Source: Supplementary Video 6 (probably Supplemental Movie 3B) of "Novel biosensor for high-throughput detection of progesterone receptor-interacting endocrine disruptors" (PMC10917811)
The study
The authors build a mouse hepatoma cell line (Hepa1 Tet-off) carrying a fluorescent chimeric receptor, meant to report chemicals that bind the progesterone receptor. They measure GFP in the nucleus relative to the cytoplasm after adding hormones, drugs or river water extracts.

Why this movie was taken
It is the vehicle control (0.1% ethanol, no hormone) for live-cell movies of cells given 100 nM progesterone or 100 nM mifepristone. Green is GFP-GR-PR: GFP joined to the N-terminal part of the glucocorticoid receptor and the ligand-binding domain of the progesterone receptor. The cells also express a red nuclear marker, mCherry-NF1, which is not shown in this version. Single panel, single confocal plane, 40X objective, 37 °C. The legend gives 10 min intervals for 2 h in total, but the file has about 72 frames, so the time per frame is unsure. No clock or scale bar is visible in the first and last frames.

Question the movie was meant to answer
Where in the cells is the GFP-tagged receptor during vehicle treatment, and does its distribution change over time?

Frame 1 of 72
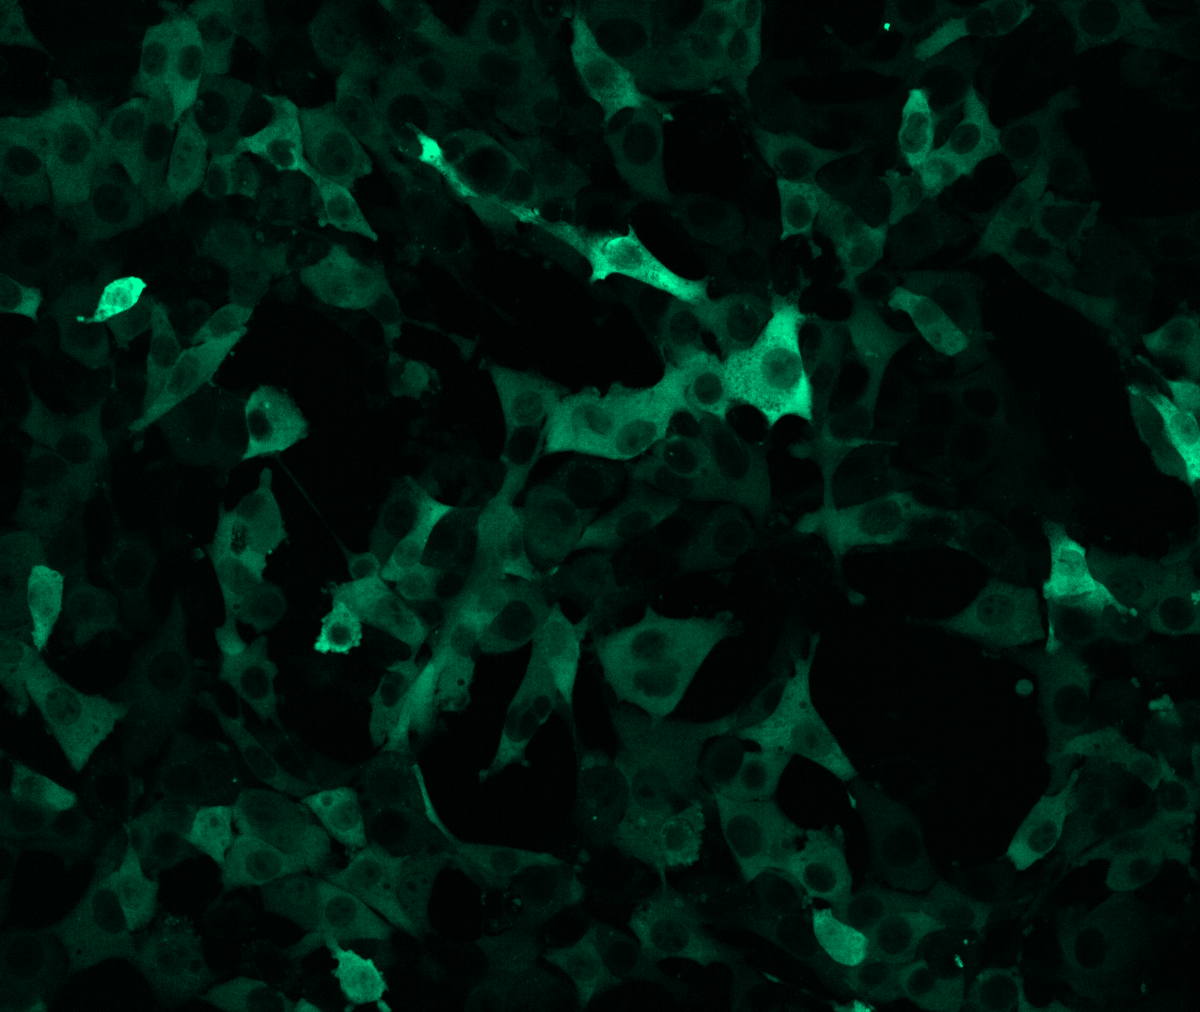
These mouse hepatoma cells carry a chimeric steroid receptor, GFP-GR-PR, in which the progesterone receptor's ligand-binding domain senses hormone and the glucocorticoid receptor's N-terminal part probably helps set where the protein rests. In other work, unliganded glucocorticoid receptor is held largely in the cytoplasm with Hsp90 and co-chaperones, whereas unliganded progesterone receptor is mostly nuclear. Ligand binding remodels that complex and favours nuclear import, so a ligand should show up here as GFP moving from cytoplasm to nucleus. This dish gets only ethanol vehicle, which tests whether the receptor stays put without hormone.

The receptor is now in its resting, mainly cytoplasmic state: in most cells, dim and bright alike, the nucleus is a darker oval within GFP-filled cytoplasm, including both nuclei of what appears to be a binucleate cell. The nuclei are not empty, so some receptor is probably inside already, perhaps through continuous shuttling. A few compact, bright cells look more even, perhaps because they are rounded and thick. In the brightest spread cell, small dark spots mark organelles, possibly vesicles or lipid droplets, that exclude the receptor. Expression varies widely between neighbours, so the nucleus-to-cytoplasm ratio within each cell is more informative than its brightness.

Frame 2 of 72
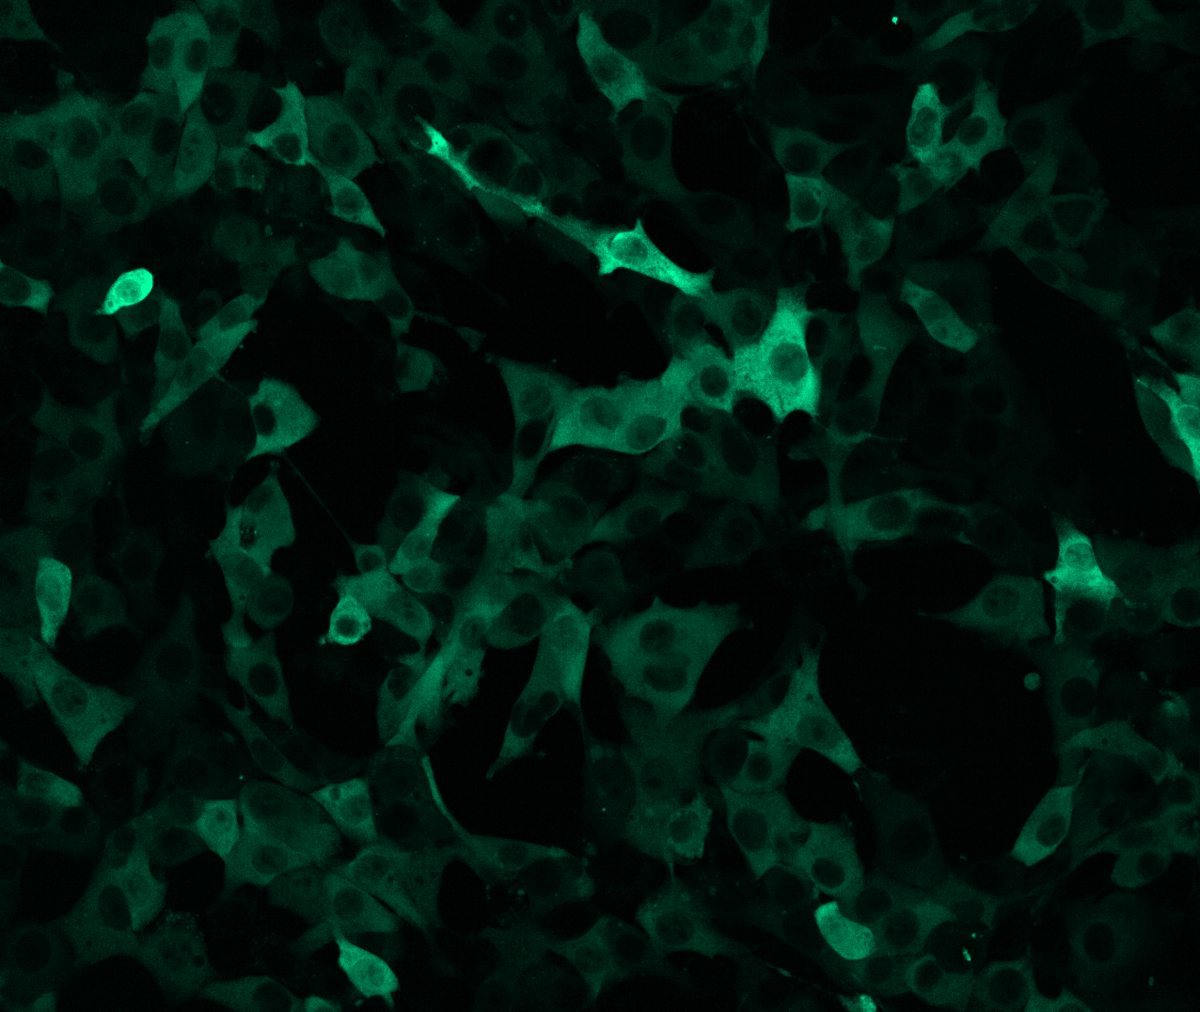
The receptor stays in its resting state over this first interval. In the brightest spread cell, its dimmer neighbours and the binucleate-looking cell, each nucleus remains a darker oval with about the same contrast against its GFP-filled cytoplasm. That is what a chimera still held by its chaperones, or exported as fast as it enters, would look like; the image cannot separate these two. Ethanol and handling have therefore caused no visible import so far.

The cells themselves are active. The small bright cell beside the left-hand gap draws in its pointed ends and becomes a smoother oval, and a ruffled bright cell near the centre-left loses much of its fringed border. These changes probably reflect actin-driven protrusion and retraction, although a slight focus change could contribute, since the whole field also shifts a little. The spread cells barely change shape, so this remodelling is local and comes without receptor relocation.

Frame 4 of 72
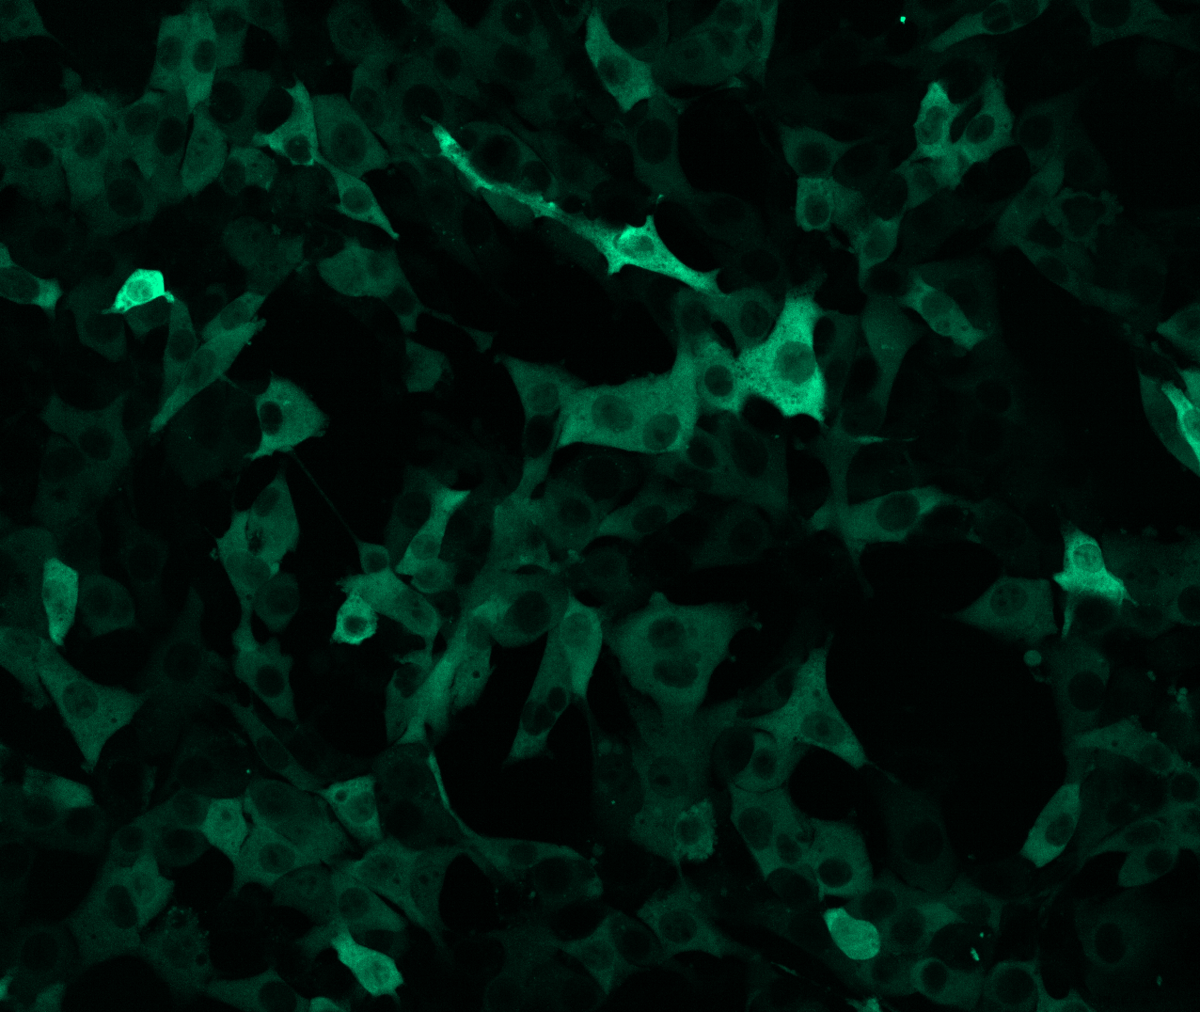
The receptor remains in its unliganded, mainly cytoplasmic distribution. Nuclei stay darker than the surrounding cytoplasm in the brightest spread cell, in the cell with two nuclei beside it and in dimmer neighbours, with no consistent gain in nuclear GFP. The absence of a shared shift argues against the vehicle or early handling triggering import, although a slow change could still emerge.

The small bright cell near the left edge reverses its earlier rounding: it is still oval one frame on, then becomes angular and pushes out a small bulb at one corner. Its retraction was therefore part of a reversible shape cycle, probably driven by changing actin protrusion, contraction and adhesion. Its nucleus is visible before and after the change, at about 0.7 of the cytoplasmic GFP, so reshaping does not alter how much receptor it holds out. Meanwhile, a bright bean-shaped cell in the lower right becomes slightly rounder, which could be loss of adhesion or early mitotic rounding; no division is visible.

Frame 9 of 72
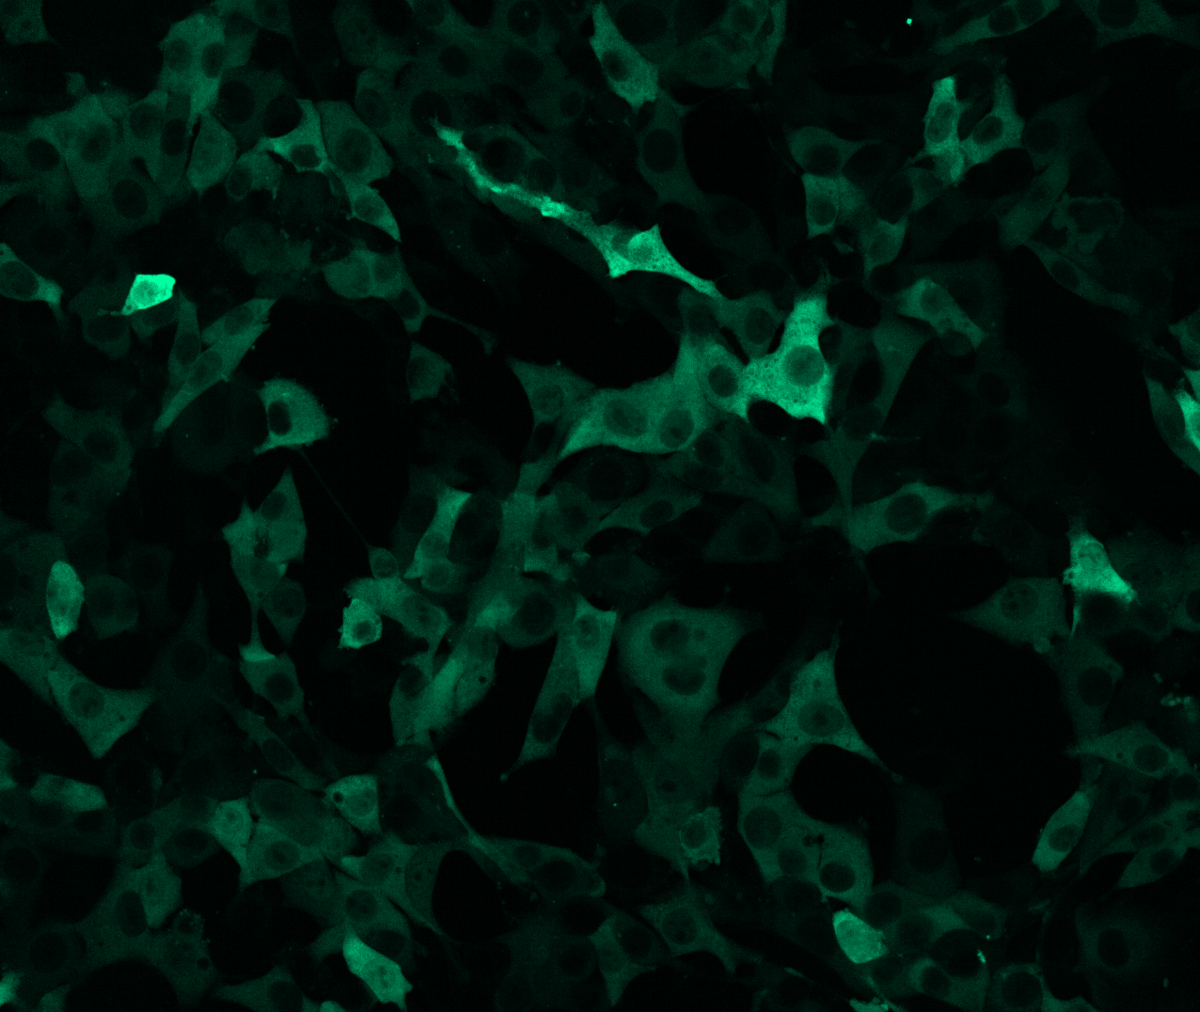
The receptor is still resting in the cytoplasm. The brightest spread cell, its binucleate-looking neighbour and dimmer cells all keep darker nuclei, with no shared nuclear gain. This steadiness persists while the cells crawl and reshape, so cell movement by itself does not appear to drive import.

The small bright cell near the left edge holds the angular form it has just taken, with a flat leading edge and one thin beaded process behind, as a cell does when protrusion and trailing adhesion are in balance. The bright lower-right cell I flagged for possible mitotic rounding becomes more wedge-shaped and ruffles along one edge instead, which makes mitotic entry unlikely. In the lower right-centre, cells draw back and the small gap between them widens by roughly a fifth, probably through actomyosin pulling against weak adhesions. Beside the lower central gap, a slender cell narrows its blunt end into a thin tail, as expected when a cell edge retracts but stays anchored at one point. These changes differ from cell to cell, suggesting ordinary motility rather than a common response to vehicle.

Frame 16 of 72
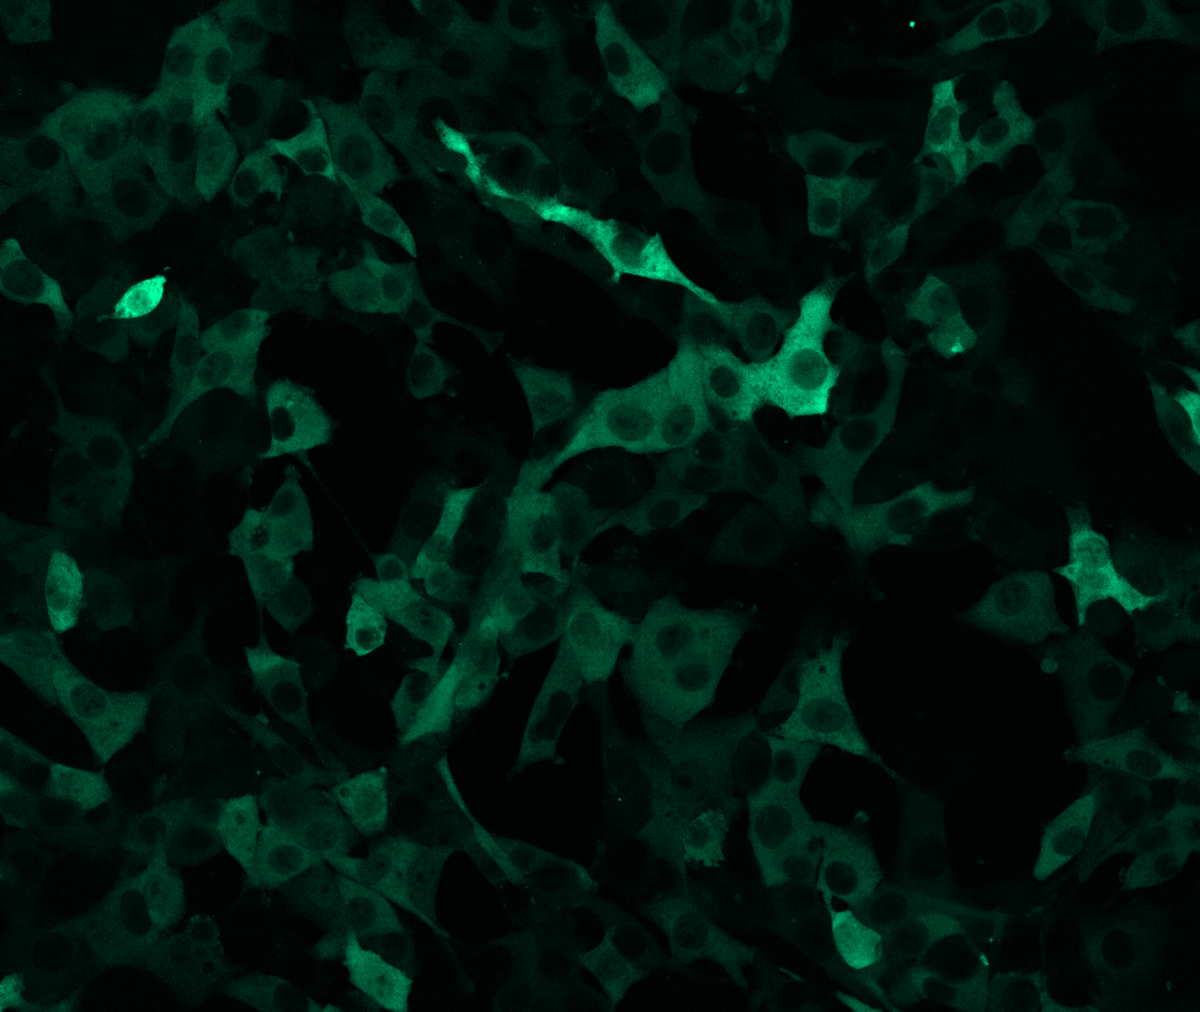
The receptor still rests in the cytoplasm: the brightest spread cell, its binucleate-looking neighbour and many dim cells keep darker nuclei, with no build-up of nuclear GFP. In the long, thin bright cell the nucleus looks clearly darker now, its GFP falling from about 0.7 to 0.5 of the cytoplasmic level. This is probably not export: a bright lobe of cytoplasm that overlapped the nucleus slides off it, and other cells show no matching change.

Motility continues cell by cell. The small bright cell near the left edge rounds to an oval again and then draws out pointed ends, so its shape keeps cycling. The bright cell near the right edge, whose nucleus is already visible, broadens the arm on its far side and puts out a new pointed spike while a thin process still anchors its base. A spindle-shaped cell to the right of the brightest one pulls in its trailing tip and becomes compact, probably by contracting against released adhesions. The lower-right cell once suspected of mitotic rounding gains a thin process reaching toward its upper neighbour, further weakening that idea. Spreading and retraction occur side by side, so vehicle is imposing no common shape response, and receptor retention tolerates both.

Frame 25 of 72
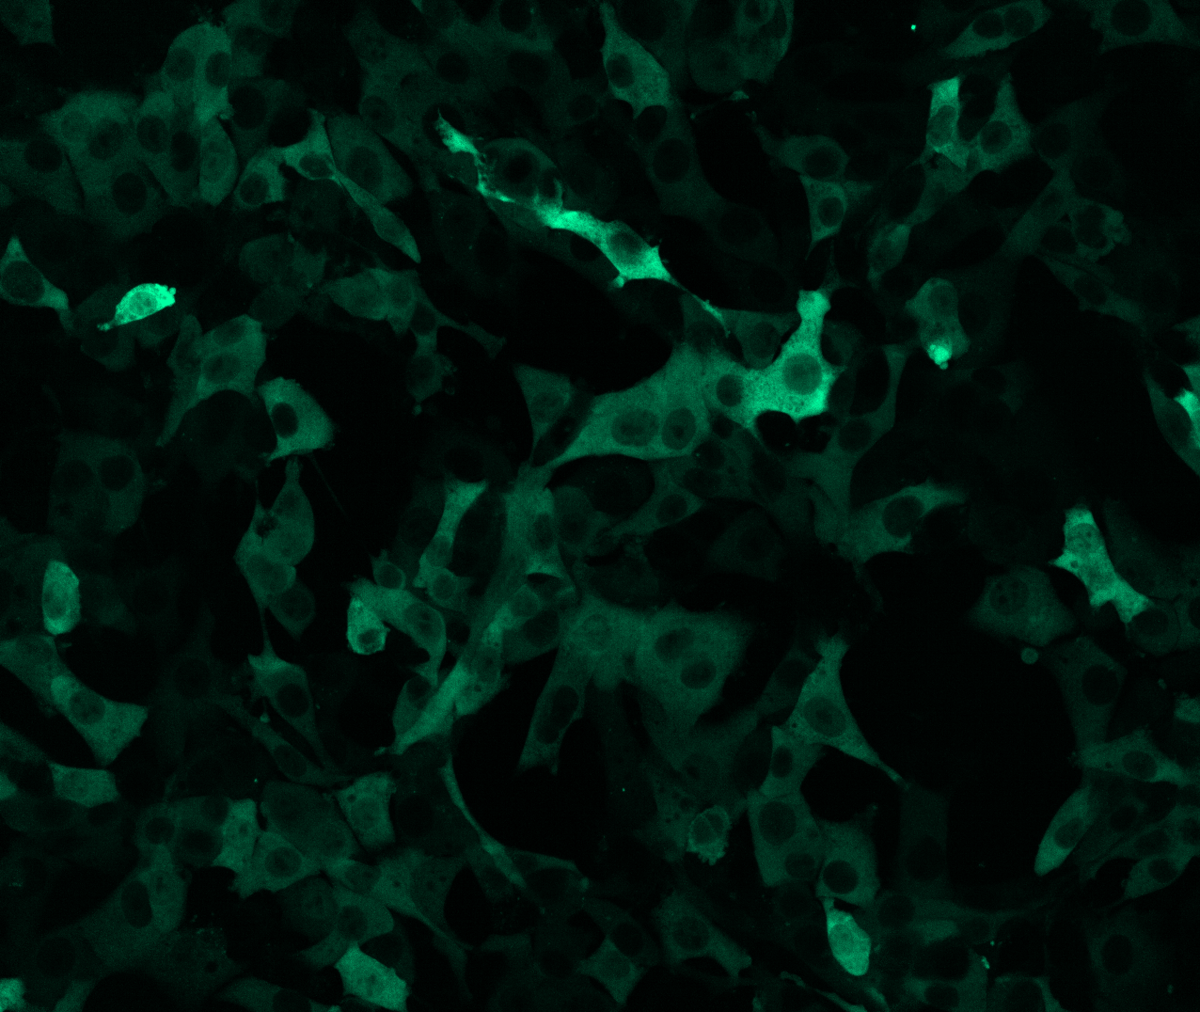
The receptor still sits mainly in the cytoplasm without hormone, even in cells that change shape strongly. The brightest spread cell narrows its upper arm step by step into a stalk with a blunt, rounded tip, yet its nucleus stays at a little under half the cytoplasmic GFP, and both nuclei of the binucleate-looking neighbour stay dark too. Receptor retention therefore does not depend on a fixed cell shape.

The arm's narrowing probably reflects cortical contraction while the tip remains attached. The long, thin bright cell also withdraws cytoplasm from its ends: the upper process thins into a ragged strand and the opposite tail becomes fine and beaded, leaving most of the cytoplasm around a distinct darker nucleus. That fits retraction against lingering adhesions, though part of each process could have left the confocal plane. The star-shaped cell near the right edge pulls in the thin process at its base but keeps its side spike and broad arm, so it becomes a more elongated wedge. Beside the dim cell to the right of the brightest one, a small, very bright patch grows and sheds rounded blebs at its edge, probably the top or edge of a strongly expressing cell rising into the confocal plane.

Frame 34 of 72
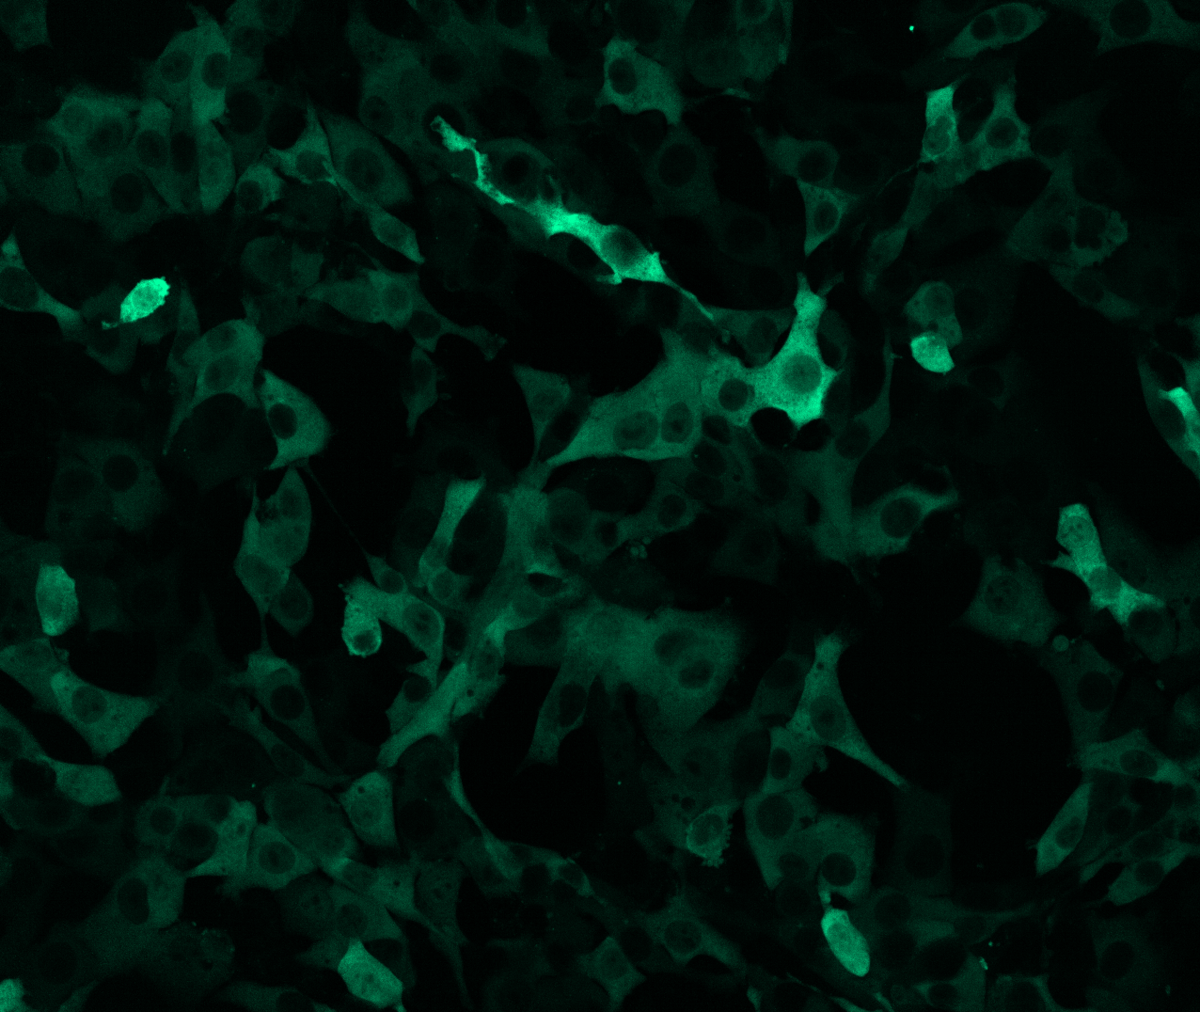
The receptor remains held in the cytoplasm without hormone. The brightest spread cell, the long, thin bright cell, the binucleate-looking cell and their dim neighbours all keep darker nuclei, so nearly halfway through the recording there is still no sign of a slow, shared import.

In the brightest spread cell, the blunt tip of the upper arm splits: one bright prong sharpens to a point while a dimmer prong persists beside it, as would happen if the tip held on at two adhesions and the edge between them pulled in. The long, thin cell keeps both narrow processes, so its withdrawal has slowed, probably because the ends remain anchored. Near the top, a spindle-shaped cell draws in its upper process and broadens around a clearly darker nucleus.

To the right of the brightest cell, the small bright patch enlarges early in the interval into a compact body, then holds its size. A companion view of this field with the nuclear marker shows a nucleus coming into focus inside it, so this is a separate, strongly expressing cell entering the confocal plane and not a bleb. Its GFP is nearly even across nucleus and cytoplasm, as in other compact, bright cells, and with one rounded cell emerging from out of focus that is poor evidence of import.

